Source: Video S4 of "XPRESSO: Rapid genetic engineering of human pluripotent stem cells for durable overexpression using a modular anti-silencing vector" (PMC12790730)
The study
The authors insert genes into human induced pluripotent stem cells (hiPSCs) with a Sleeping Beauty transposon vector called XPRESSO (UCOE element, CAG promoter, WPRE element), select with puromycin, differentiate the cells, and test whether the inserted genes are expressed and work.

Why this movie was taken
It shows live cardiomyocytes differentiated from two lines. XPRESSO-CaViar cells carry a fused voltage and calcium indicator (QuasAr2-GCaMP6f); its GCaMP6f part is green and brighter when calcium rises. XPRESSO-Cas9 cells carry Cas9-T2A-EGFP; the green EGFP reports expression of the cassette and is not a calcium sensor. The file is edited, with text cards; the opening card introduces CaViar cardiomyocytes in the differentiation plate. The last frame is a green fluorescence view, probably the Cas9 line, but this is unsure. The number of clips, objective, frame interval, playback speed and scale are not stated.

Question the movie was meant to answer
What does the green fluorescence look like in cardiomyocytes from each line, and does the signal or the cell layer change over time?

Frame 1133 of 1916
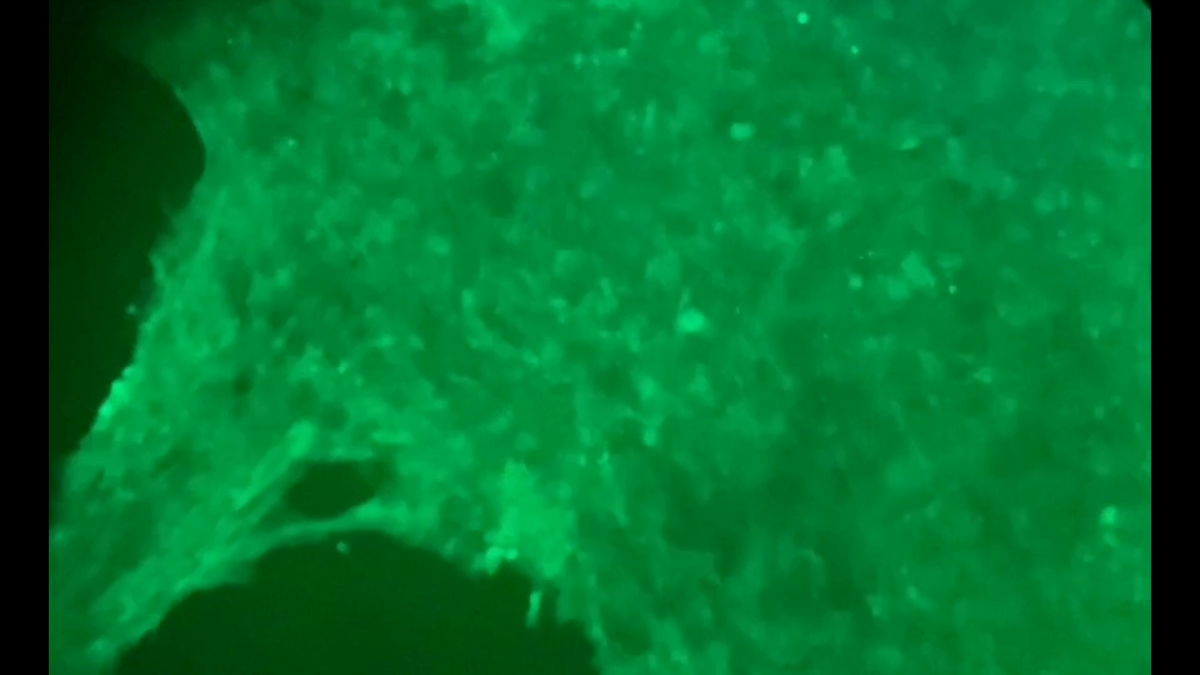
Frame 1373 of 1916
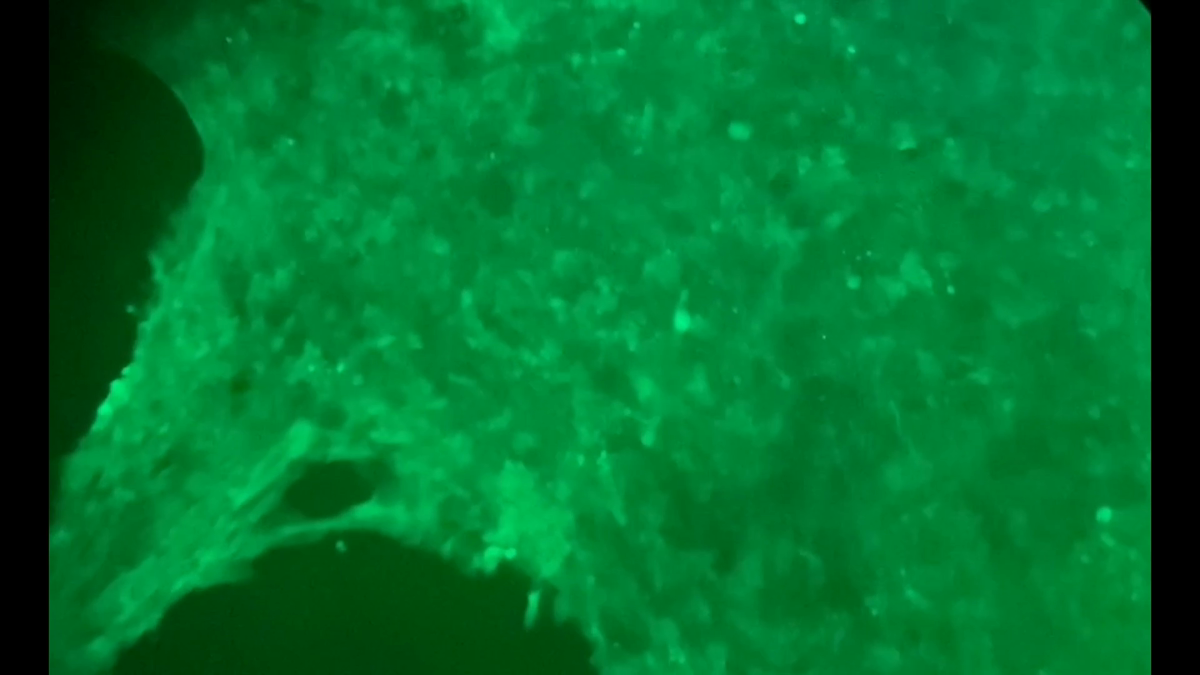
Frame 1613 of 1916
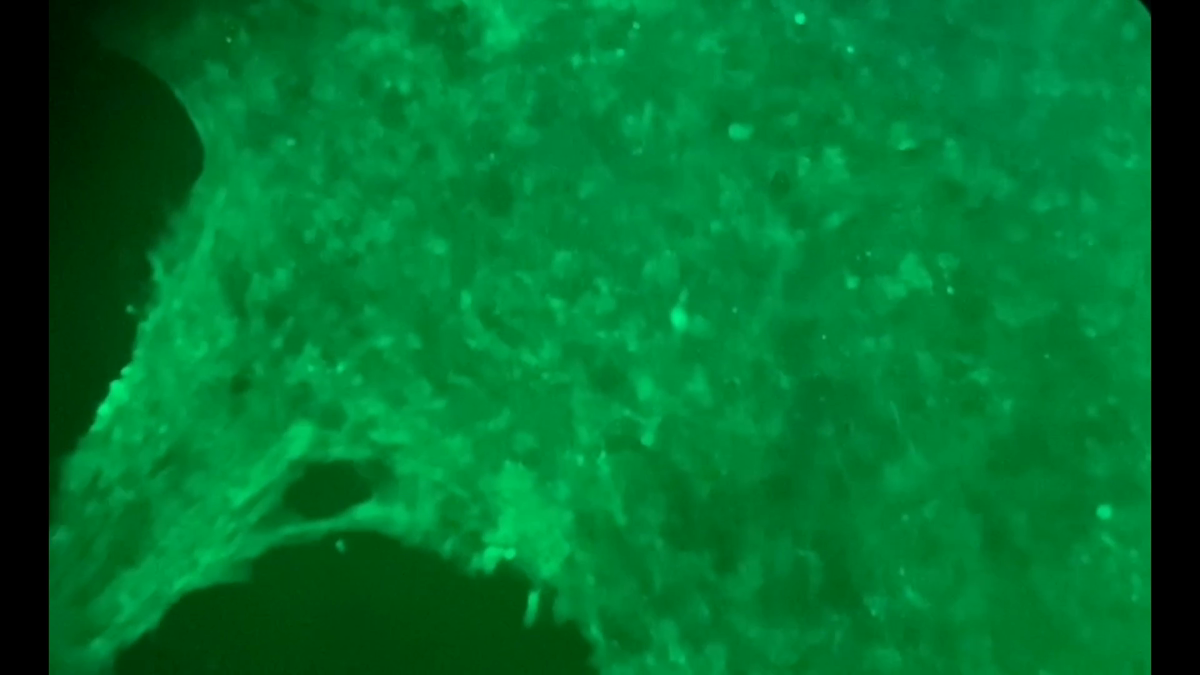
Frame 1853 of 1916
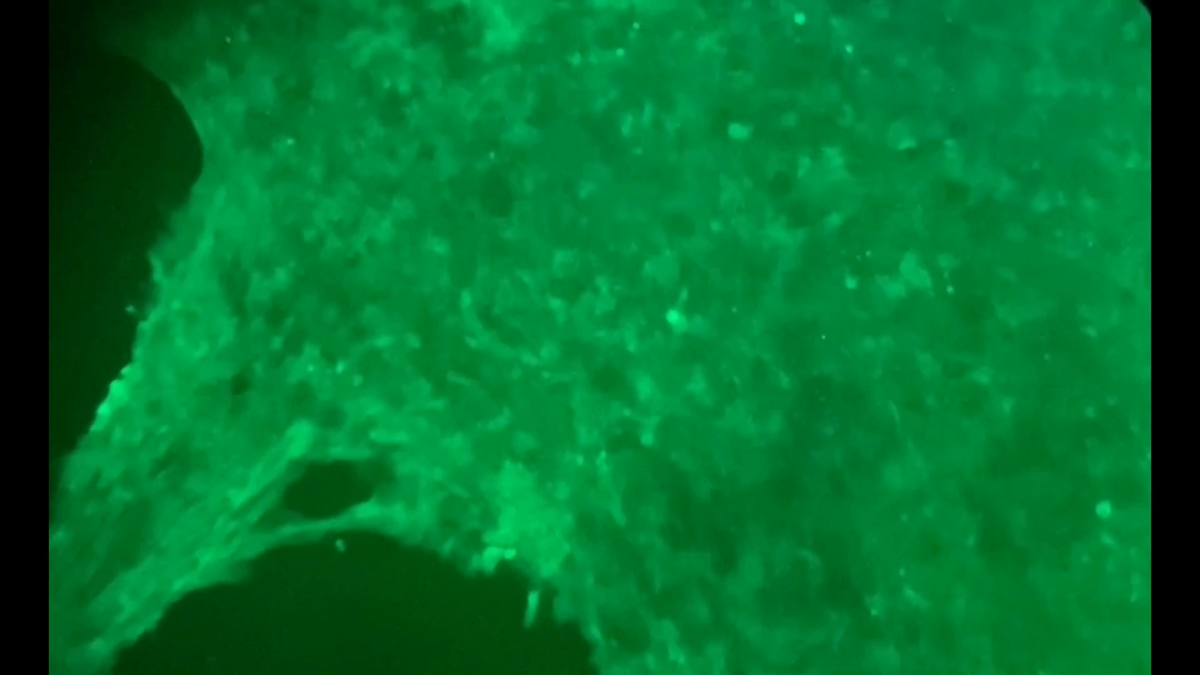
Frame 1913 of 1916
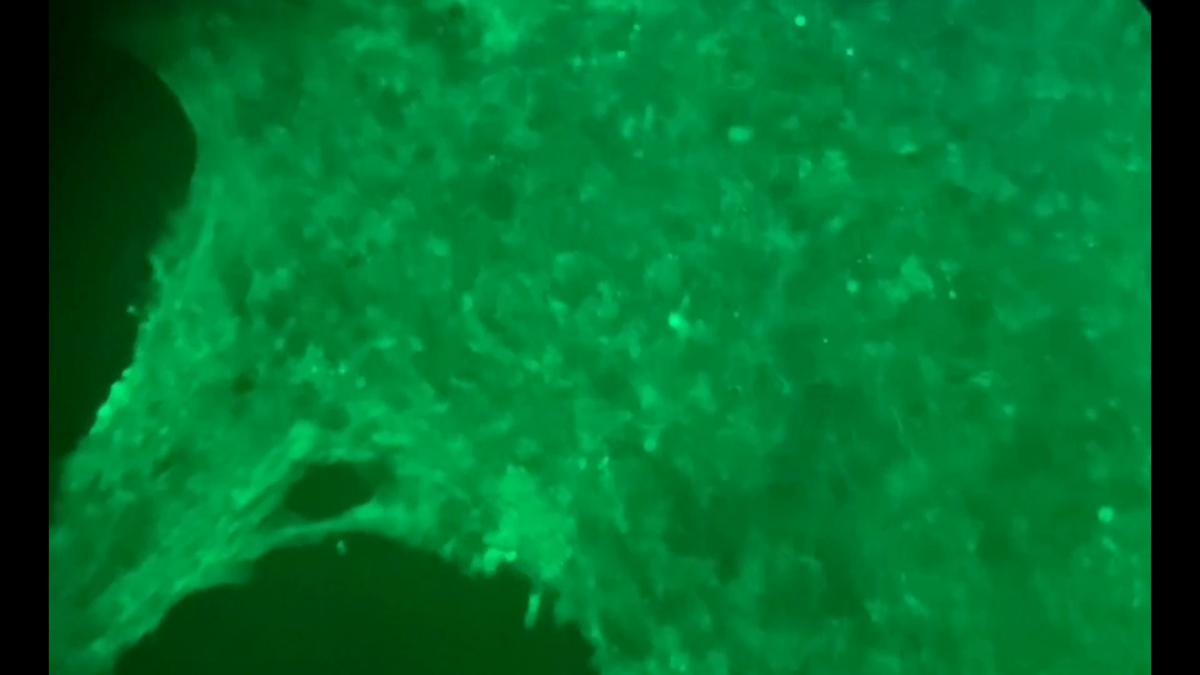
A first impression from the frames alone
Contraction crosses the Cas9 sheet slowly enough to fill about a third of each cycle, without fading. Seen: the rounded border reaches its largest displacement well before the centre, and the far bright cell moves later still, about 15 frames behind in a 48-frame cycle. Recoil follows the same order and the far side moves at least as much as the middle. Established: coupled cardiomyocyte layers usually conduct so fast that one microscope field contracts almost together. Inference: coupling is weak or the path is winding (immature gap junctions, non-myocytes between myocytes), or a mechanical wave in soft tissue is being seen. A delay that large would put early and late regions in opposing phases, so part of the force would stretch neighbours instead of shortening the sheet.

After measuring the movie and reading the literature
Each beat moves the far side late
In one filmed sheet of human stem-cell-derived heart cells, the far side of the view moved about a quarter to a third of a beat after the near side in all 16 beats measured; slow conduction fits somewhat better than passive tugging, but no electrical or calcium signal was available to decide.

What cannot be settled comes first. There is no calcium or voltage signal, scale or stated frame rate, so this movie cannot prove that the wave is electrical or give its speed.

What is seen is firm for one sheet. In the last clip of Video S4, tissue by the rounded border moves first, the centre about 7-8 frames later and the bright far cell 12-14 frames later in a 48-frame cycle, in 16 of 16 beats. Template tracking agrees. The delays form a nearly flat tilted plane (R2 0.96) spanning 27-32% of the cycle. Fixed landmarks stay still and the clip is not looped.

The first reader was wrong on one point: movement fades, from 26 px at the border to 15.5 at the centre and 12 at the far side.

Two explanations remain open. Tissue may regenerate the beat as it goes, slowly. In favour, the far upstroke is no slower than the border's (4.5 against 8 frames), harmonics do not decay, and more movement survives than simple damping predicts. Alternatively, a strong contraction at the upper left drags the rest. In favour, the travelling band is stretch rather than shortening, motion in the main sheet points to that corner, and no separate shortening of the far tissue could be isolated. I put the first at about 60% and the second at 25%. Upper tissue does recoil while lower tissue is still being stretched, but whether muscle forces oppose each other is untested.

If the file runs at 60 frames per second (from card lengths and labelled pacing in a sister movie) and a pixel is 1-2.5 um (my estimate), the front moves at 0.35-0.9 cm/s. Without assuming the frame rate, 10 cm/s is implausible, but the published 3.5 cm/s is not excluded.

Repeats are thin. One region of an EGFP line shows phase spreads of 22-29% of its cycle, though I fitted no plane there. A compact cluster shows 6%, but its beat is long, so its lag in frames (about 7) is not clearly different. The third movie is sampled too coarsely.

The passages and figures read (Figs 3, 6, 7) do not report this timing; the supplements were unavailable. The nearest known result is slow conduction in young human monolayers, 3.5 cm/s at day 18 (PMC5339708); early chick heart conducts at 0.5-1.3 cm/s. What is left is one more example of a known kind, with an unusually large lag for its beat.

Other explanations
1. Passive pull and recoil from a strong contraction at or beyond the upper left, perhaps in a partly detached sheet (about 25%). For: stretch band, direction of motion, larger border movement, recoil in the same order. Against: sharp far upstroke, more movement left than simple damping predicts. Not excluded. A purely elastic wave in kPa tissue would be about 1 m/s, too fast (established physics).

2. Near-simultaneous excitation with a gradient in contraction timing or strength (about 10%). For: PMC7511828 found contraction order can depart from electrical order. Against: smooth plane, R2 0.96. Needs a calcium or voltage signal.

3. Mixed or other causes, including a curved or off-field path (about 4%).

4. Slowed playback, rolling shutter, drift, loop or tracking error (about 1%). A lag in fractions of a beat does not depend on playback; drift and loop were tested, tracking cross-checked.

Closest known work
Passages were opened in each; none was read in full.
- PMC5339708 (nearest): hESC-CM monolayers on electrode arrays, about 35 mm/s at day 18, 120 mm/s at day 28. Same: slow conduction of immature human sheets. Differs: electrical, calibrated.
- PMC7511828: motion vectors with field potentials in hiPSC-CM sheets; contraction spreads from the paced site, the centre may be passively stretched, contraction order can depart from electrical order. Differs: 1 ms isochrone steps over a 1.4 mm view.
- PMC9299844: patchy contraction, start times spread 20-38 ms.
- PMC13349655: 2D hiPSC-CM calcium waves 10.3 cm/s at day 7.
- PMC6438583: 70% non-conducting cells halve velocity from 10-14 cm/s (rat).
- PMC5715694: embryonic chick heart, 0.5-1.3 cm/s in slow regions.
- PMC7031392: travelling waves in hiPSC-CM rings; no velocity in the passages.

Left as new: only that the lag fills about a quarter to a third of the cycle in one unpurified differentiation-plate field, read from EGFP video.

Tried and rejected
- Looped clip: rejected. Camera motion: rejected.
- Minimum-area-strain timing as proof of active shortening: too patchy, so it gives no support to the active reading.
- mmc4 as a clean negative: rejected on checking. 6% of a 111-frame cycle is about 7 frames, sampled every 10; if mmc4 runs at 30 fps that is about 0.23 s, similar to the Cas9 lag.
- mmc3 brightfield (42% spread): too few samples per beat.
- mmc4 BF3 and GFP segments: edit transition or drift, discarded.
- mmc4 scale bar reads '200pixel', no micrometres.
- EGFP brightness as a timing signal: not used.
- Not run: passive-sheet simulation, plane fit in mmc2.

